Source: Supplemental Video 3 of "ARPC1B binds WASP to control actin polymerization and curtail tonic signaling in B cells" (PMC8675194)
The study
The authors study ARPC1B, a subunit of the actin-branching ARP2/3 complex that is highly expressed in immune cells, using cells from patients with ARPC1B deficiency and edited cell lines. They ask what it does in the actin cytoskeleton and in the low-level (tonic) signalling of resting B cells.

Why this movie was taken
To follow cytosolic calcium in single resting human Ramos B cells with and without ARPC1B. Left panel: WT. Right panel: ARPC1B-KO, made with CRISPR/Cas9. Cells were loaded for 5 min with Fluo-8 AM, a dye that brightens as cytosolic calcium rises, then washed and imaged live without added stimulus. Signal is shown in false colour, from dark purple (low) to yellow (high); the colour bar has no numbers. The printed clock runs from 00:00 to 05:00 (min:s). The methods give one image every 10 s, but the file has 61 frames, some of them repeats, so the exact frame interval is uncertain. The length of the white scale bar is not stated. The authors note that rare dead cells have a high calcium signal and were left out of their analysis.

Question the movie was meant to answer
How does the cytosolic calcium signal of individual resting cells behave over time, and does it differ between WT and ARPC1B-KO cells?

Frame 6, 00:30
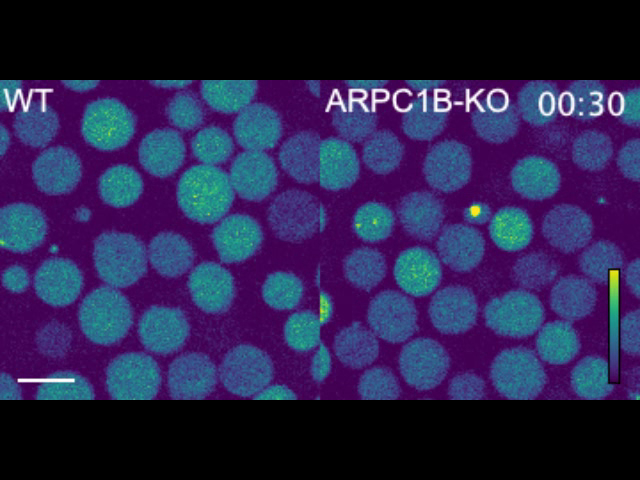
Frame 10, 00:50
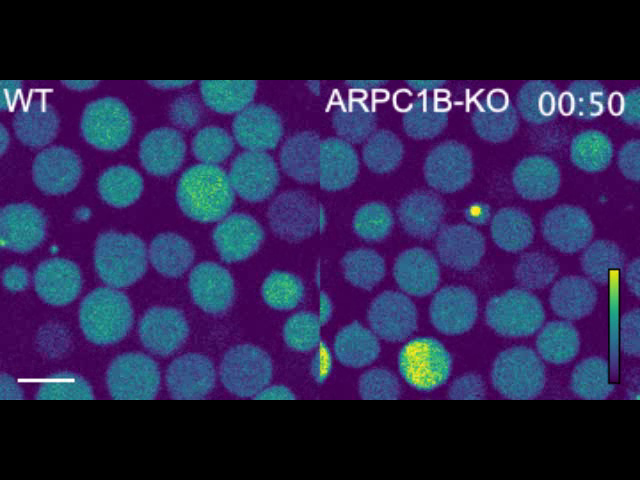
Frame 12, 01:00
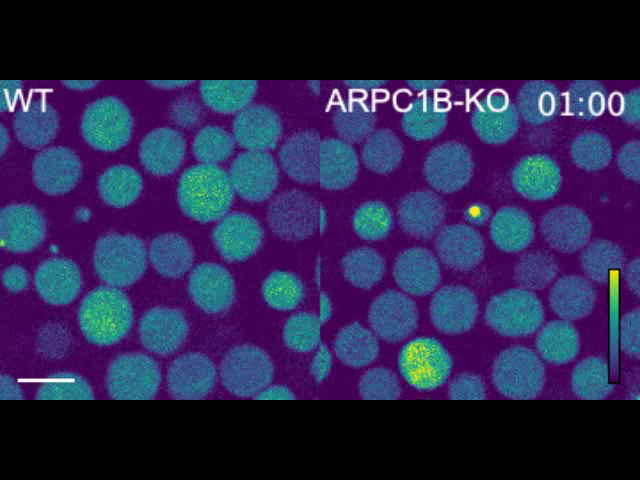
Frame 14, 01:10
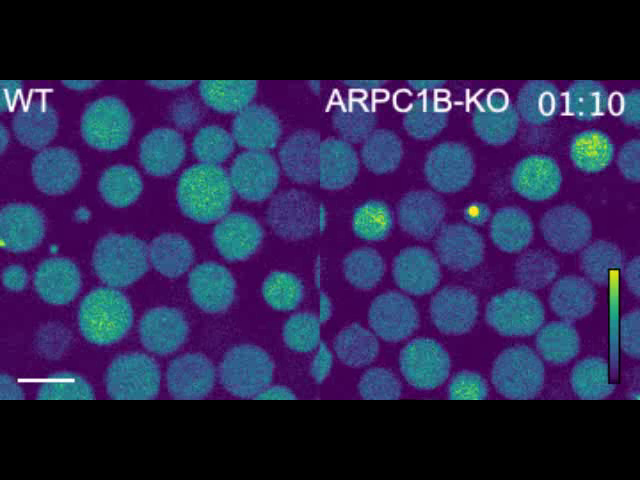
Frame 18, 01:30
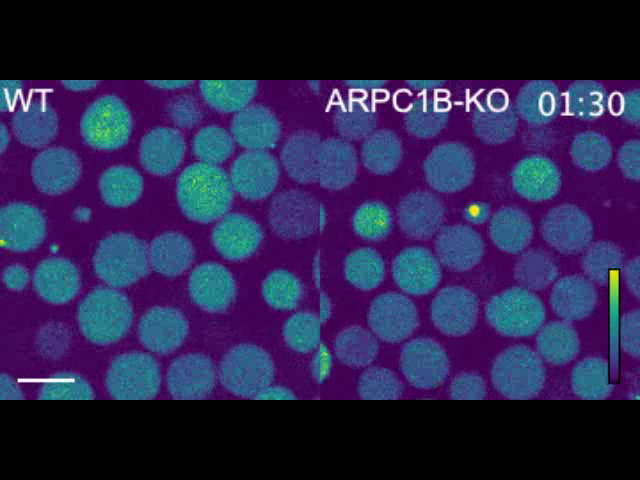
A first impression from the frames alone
One KO cell may run a near-regular calcium clock of about 40 to 50 s, hidden by variable peak height. Seen: putting all its rises in order, this cell has local maxima at about 00:20, 01:10, 01:50 (weak), 02:40, 03:30, 04:20 and 05:00. The gaps are 50, 40, 50, 50, 50 and 40 s, which is regular within the 10 s sampling. The notes treated these as separate repeats and took irregular firing from another cell as the rule. Inference: steady IP3 production with cyclic IP3 receptor inhibition and store refilling would set the spacing, while store content sets the height. Tonic signalling without ARPC1B might then be a maintained drive into an oscillator rather than random bursts. Caveat: the 01:50 maximum is small, the peaks were picked by eye, and this is one cell.

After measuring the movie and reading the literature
One knockout B cell pulses every 50 seconds
In 1 of 22 ARPC1B-lacking B cells the calcium signal peaked about every 40 to 50 seconds for five minutes, but the other knockout cells did not share this regularity and the recording is too short and coarse to call it a clock.

First, what went against the claim. The direct rhythm tests are weak, the regularity is seen in 1 of 22 knockout cells, and it depends on leaving out one small bump. The proposed cause was not measured at all.

Resting B cells make small spontaneous calcium pulses. The source paper shows that losing ARPC1B makes them larger and more frequent, and that blocking SYK quiets them. The question is whether one knockout cell fires like a clock.

The movie holds 31 distinct images at 10 s. I converted false colour to a scalar and traced 22 KO and 18 WT cells. The chosen cell peaks at 20, 70, 110, 160, 210 and 260 s, as the reader said. The 300 s value is the last frame, so not a proven peak, and the reader missed a bump at 280 s about twice the noise. The six peaks survive frame-pair, ROI and drift checks, and the doubted 110 s peak is about ten times noise.

The gaps, 50, 40, 50, 50, 50 s, have CV 0.09. Corrected for choosing the best of 22 cells, p is 0.01-0.03 at peak thresholds 6-12, but 0.93 or more at threshold 5, where the bump counts. Autocorrelation at 50 s is no better than chance, although a simulated clock with variable height would exceed it in 75-79% of runs. A 48 s component after high-pass filtering has p 0.026-0.037, uncorrected.

It does not generalise. The other 6 KO cells with at least five peaks have CVs of 0.32-0.65. No CK-666 cell of 11 reaches CV 0.12; four have about 0.16-0.21, not significant after correction. The clearest 50 s-range rhythm in that movie is in an untreated cell, so nothing ties regularity to ARP2/3 loss. No WT cell had five peaks, so WT timing cannot be compared.

Best reading (about 60%, inference): noisy calcium release followed by recovery, with this cell at the regular end of a mixed population. Chance plus selection is about 22%, a true oscillator in this cell about 16%. PMC2917103 describes just this range, irregular to nearly periodic, for spontaneous astrocyte spikes; PMC12373179 finds weak interval-height coupling in HEK293 cells. What is left as new is one B cell.

The paper plots overlaid traces and variance but no intervals, and its supplement adds no calcium data. Sampling at 1 s for 20-30 min would decide.

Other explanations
1) Chance plus choice by eye (about 22%). For: fails if the 280 s bump counts; 2 of 22 KO cells pass the high-pass rhythm test at p<0.05 where about 1 is expected. Against: best-of-22 CV p 0.01-0.03.
2) A true near-periodic oscillator in this one cell (about 16%). For: CV 0.09; 48 s component p 0.026-0.037. Against: autocorrelation and raw sinusoid not significant; 5 complete gaps; 10 s grid.
3) Artefact: repeated frames, drift, compression, ROI (about 2%). Against: a check checks.
Aliasing of faster spikes cannot be tested at 10 s; declines lasting several frames at 20, 70 and 210 s argue against it.
An ARPC1B-specific rhythm: 0 of 18 WT cells had 5 peaks, so WT regularity cannot be compared; in Video 2, 2 of 15 untreated cells passed the AR(1) rhythm test against 1 of 15 CK-666 cells (shuffle test: 3 against 5), which speaks against specificity.
The claimed cause (steady IP3 sets spacing, store content sets height) has no test here: neither IP3 nor store calcium was recorded.

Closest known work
Nearest: PMC2917103 (opened): spontaneous IP3-type spikes in unstimulated astrocytes and simulations; cells under the same conditions range from rare and irregular to fast and more periodic, with interval SD linear in the mean. Same: a regular cell among irregular ones. Differs: astrocytes. Left as new: only that one ARPC1B-KO Ramos cell shows it.
PMC12373179 (opened): HEK293 intervals are a fixed refractory part plus a random part; interval and next peak height mostly weakly or not correlated. Differs: carbachol stimulated.
PMC10641176 (opened): Jurkat oscillations with IP3R and CRAC oscillators; anti-CD3 stimulated.
PMC12354650 (opened): spontaneous oscillations in neutrophil-like cells need PLCgamma2; no timing analysis in the passages read.
PMC8675194 (source, passages and Figure 4 read): same cells, no timing statistics.
No paper on interval regularity in resting B cells was found.

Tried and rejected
Frame repeats, ROI size and common drift as causes of the peaks: rejected. The 110 s peak as noise: rejected. A KO-wide clock: rejected. CK-666 cells as a firm replicate: not significant after correction. Running the high-pass rhythm test on every cell, first done only on the target: KO 2 of 22, WT 0 of 18, CK-666 1 of 15, untreated Control 2 of 15 at AR(1) p<0.05; a second KO cell (511,228) ranks above the target (42 s, p 0.014) although its interval CV is 0.32. KO cell (572,296) has 30 s autocorrelation but only over its last 90 s. Segmentation in a check lost round cells, fixed; edge, text-covered and dead objects excluded. A prominence listing failed in a check and was redone in a check. Not runnable here: 1 s sampling, longer recording, IP3 or store readout, inhibitor effect on period.

